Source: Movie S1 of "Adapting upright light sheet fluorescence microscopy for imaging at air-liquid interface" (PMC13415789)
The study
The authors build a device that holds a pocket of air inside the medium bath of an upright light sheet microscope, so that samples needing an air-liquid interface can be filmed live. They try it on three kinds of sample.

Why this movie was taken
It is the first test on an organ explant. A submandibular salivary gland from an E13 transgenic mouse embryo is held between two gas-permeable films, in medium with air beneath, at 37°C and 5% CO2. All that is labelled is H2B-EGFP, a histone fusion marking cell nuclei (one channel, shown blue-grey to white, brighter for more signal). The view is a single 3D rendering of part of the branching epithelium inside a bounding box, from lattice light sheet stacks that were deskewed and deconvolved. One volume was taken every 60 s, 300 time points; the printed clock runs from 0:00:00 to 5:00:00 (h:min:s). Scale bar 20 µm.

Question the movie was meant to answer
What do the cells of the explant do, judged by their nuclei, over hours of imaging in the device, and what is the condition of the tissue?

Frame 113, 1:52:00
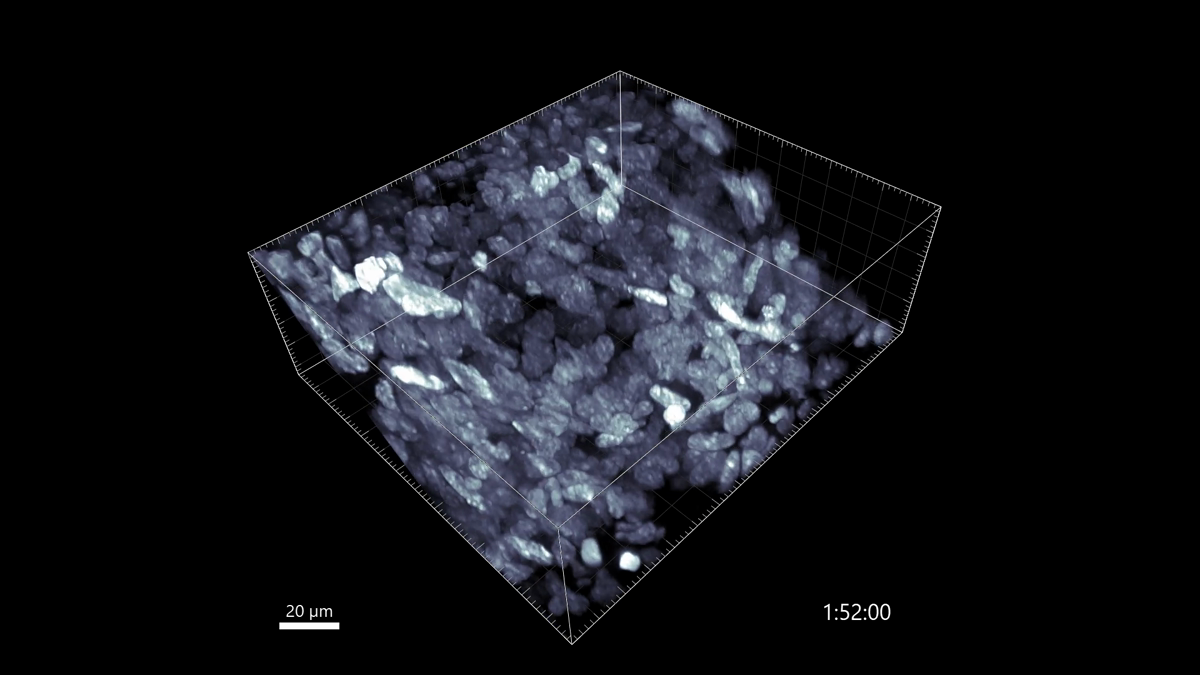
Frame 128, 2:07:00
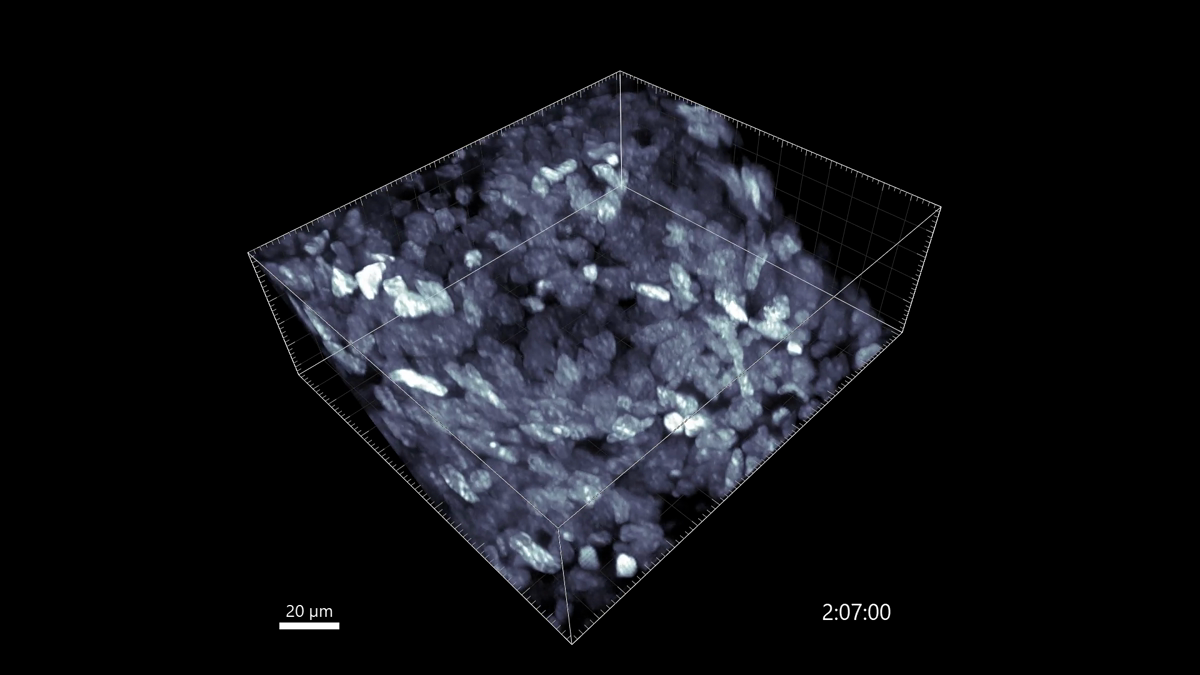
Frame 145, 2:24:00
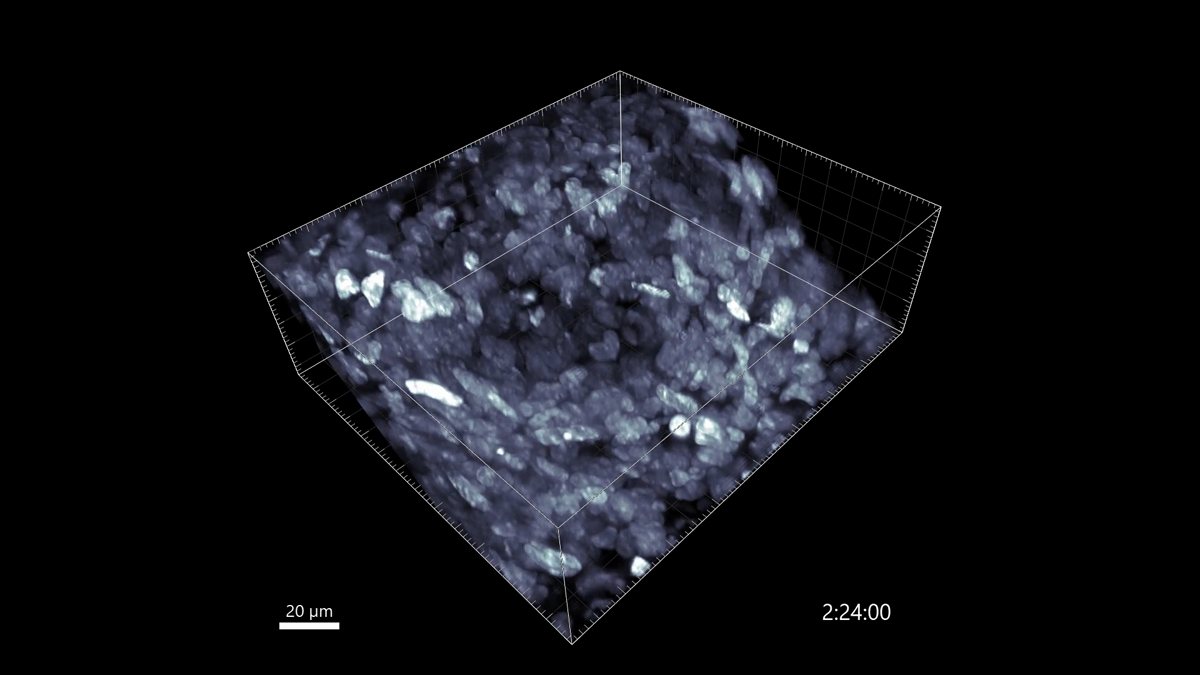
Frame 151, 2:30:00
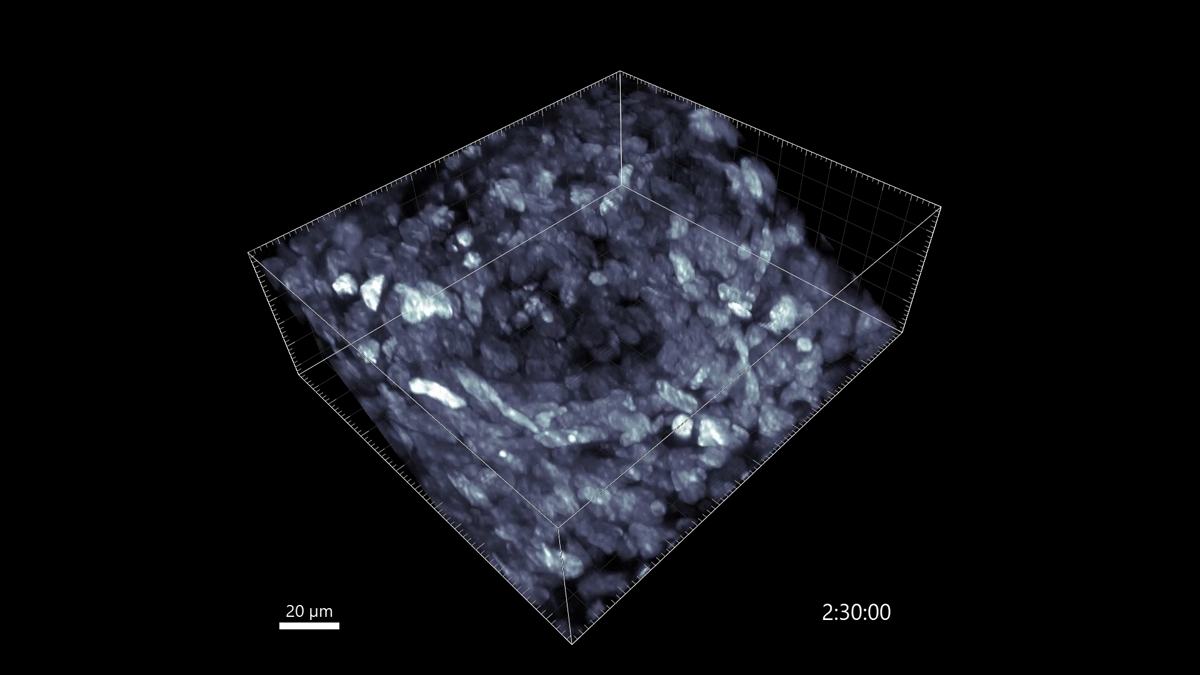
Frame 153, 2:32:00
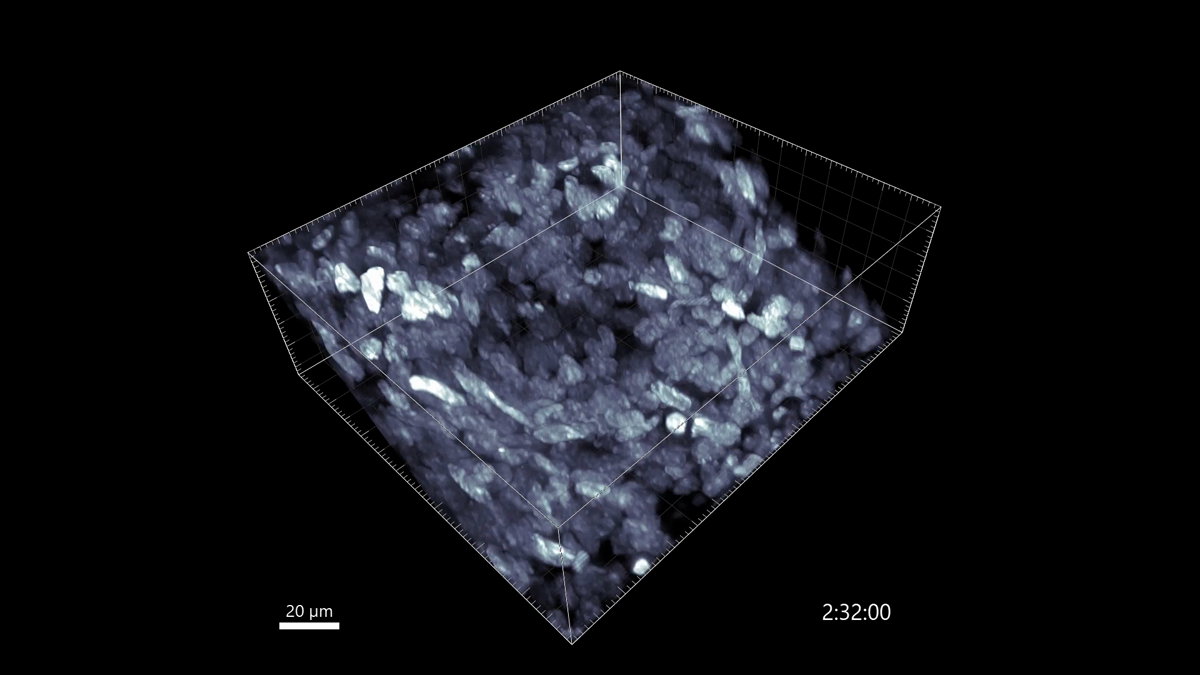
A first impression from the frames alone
Motile cells repeatedly reach condensed bodies without visibly removing them. Seen: a thin nucleus arrives at the round body at 1:48-2:04. Another touches the curved-band body at 3:38-3:39 and leaves. A third slides past the round body at 4:05-4:10 and lodges by a smaller compact body. Another reaches the far-side debris at 4:56-4:58. The round body remains after each contact. Inference: cells sample corpses but clearance is slow or abortive, through a missing eat-me signal, cells that are poor phagocytes, or explant conditions. Chance encounters in a crowded field are the main alternative.

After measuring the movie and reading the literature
Fast nuclei meet condensed bodies at chance rates
In one cultured embryonic salivary gland, fast-moving nuclei (probably of immune cells) pass beside condensed, dead-looking nuclei that can stay for hours, but at three such bodies the passes were not shown to be more frequent than at random positions, so the movie cannot show that cells sample corpses and fail to eat them.

What cannot be tested comes first. The movie is one projection of nuclei, so touching in depth, engulfment, death and immune identity are all inferred. It holds 62 repeated images and jumps at frames 89, 153 and 155, so dwell times are approximate.

The gland contains condensed, bright nuclear bodies and a set of very fast nuclei. The first reader proposed that fast cells repeatedly reach the bodies and fail to remove them.

Of the four reported contacts, two stand. One nucleus abuts the curved-band body for about two volumes and leaves; another slides past the round body around 4:05. The round body is followed through all 301 frames. At 1:48-2:04, however, the approaching nucleus is moving away at frame 118 while a different lobe emerges from under the body and stays. The far-side contact falls in the last three frames, so its outcome is unknown. The compact body by which a visitor 'lodges' became visible with that visitor: carried debris, a fragment of its own nucleus, or an arrival from depth.

Do meetings exceed chance? With 301 transient detections, none of the three named bodies was visited significantly more than random positions given the same drift; the round body was slightly above the global mean and below the nearby one. The detector caught the two standing passes but is blind to slow neighbours, to cytoplasm and to the final volumes. Counts of one to three exclude only strong attraction.

Does contact lead to loss? The authors state that the immune cells 'served to remove cellular debris'. Spots were still tracked eight volumes after 88 of 110 visits (0.80, baseline 0.849), and loose track ends were enriched for motile nuclei, 22 of 241 against 4.4%; these lean towards loss but include tracking breaks. Among 22 strict disappearances, one had a motile nucleus nearby, no more than expected. With no verified pickup as a positive control, this neither supports nor disproves removal, and single sequences hint at carried fragments.

The nearest published case is zebrafish microglia that inspect and pass a dying neuron another cell is clearing. Submandibular macrophages exist at E13.5, and adult ones are weak phagocytes. Abortive sampling is plausible, but the pixels do not require it. Chance passage beside long-lived condensed nuclei is the simpler reading, for these three bodies in this one gland. Raw volumes with membrane, macrophage and phagosome labels would decide it.

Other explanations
(1) Real sampling with slow or abortive clearance, about 0.15. For: 2 close passes with the body surviving; salivary macrophages are reported as weak phagocytes. Against: no excess of visits; no membrane or phagosome label; contact in depth unproven.
(2) The bodies are already inside or held by another cell, for example the elongated nucleus abutting the round body for over 1 h, so later passers-by have nothing to take up, about 0.1. For: checks, and zebrafish microglia that pass a neuron already being cleared. Against: that partner visibly separates by about frame 121 while the body persists.
(3) Motile cells do clear or carry debris, as the authors state, about 0.1 as the main account (it can coexist with chance passage). For: a compact body appears with the visitor at 247-249, a bright fragment leads a moving nucleus at 234-236, and a touched body is gone by 266; the loose enrichment at track ends. Against: of 22 strict disappearances, 1 (0.045) had a motile nucleus nearby, against 0.112 (own-track null) and 0.08 (surviving bodies at the same time), and that one lies at the volume edge and a view jump. No verified pickup was available as a positive control, so this null does not count against removal. The appearing body may also be the visitor's own nucleus fragmenting.
(4) The round body is a living rounded or mitosis-arrested cell, about 0.05: smooth, compact and undivided for 5 h.

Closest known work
Nearest: PMC4553390 (opened at passages), zebrafish microglia; same: other phagocytes inspect or pass close to a dying cell without taking it, over a roughly 4 h clearance; differs: labelled cells, neurons, laser injury, and one engulfer present.
PMC8766464 (opened at passages): mouse submandibular macrophages are present at E13.5, and their uptake of apoptotic cells in vitro is markedly weaker than that of peritoneal macrophages; differs: uptake tested at 8 weeks, no live gland contacts.
PMC7612538 (opened at passages): fly macrophages, uneven corpse burden, overburdened cells struggling to engulf debris even in direct contact; differs: species and labelled corpses.
PMC10952863 (opened at one passage): review; general overlap only.
PMC10820749 (not opened, abstract opening only): Muller glia contact dying cells and hand them to microglia.
Left as new: only the setting (live mouse embryonic salivary gland, 2 passes with a surviving body) and the absence of a measured visit excess; no mechanism.

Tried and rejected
Whole-frame registration was dominated by the fixed bounding box, so local blocks were used. A loose test linked track ends to motile nuclei (22 of 241, 9.1% against 4.4%), but its list included the round body itself, which never vanished, so occlusion and tracking breaks inflate it. Stricter disappearances gave 1 of 22 against 0.08-0.11, with many losses at view jumps or edges and no positive control. Fragments of the left cluster (frames 160-285) were viewed but not counted. Movie S2 could not serve as a repeat. Not possible here: depth check, membrane, death or phagosome label, freshly fixed gland.

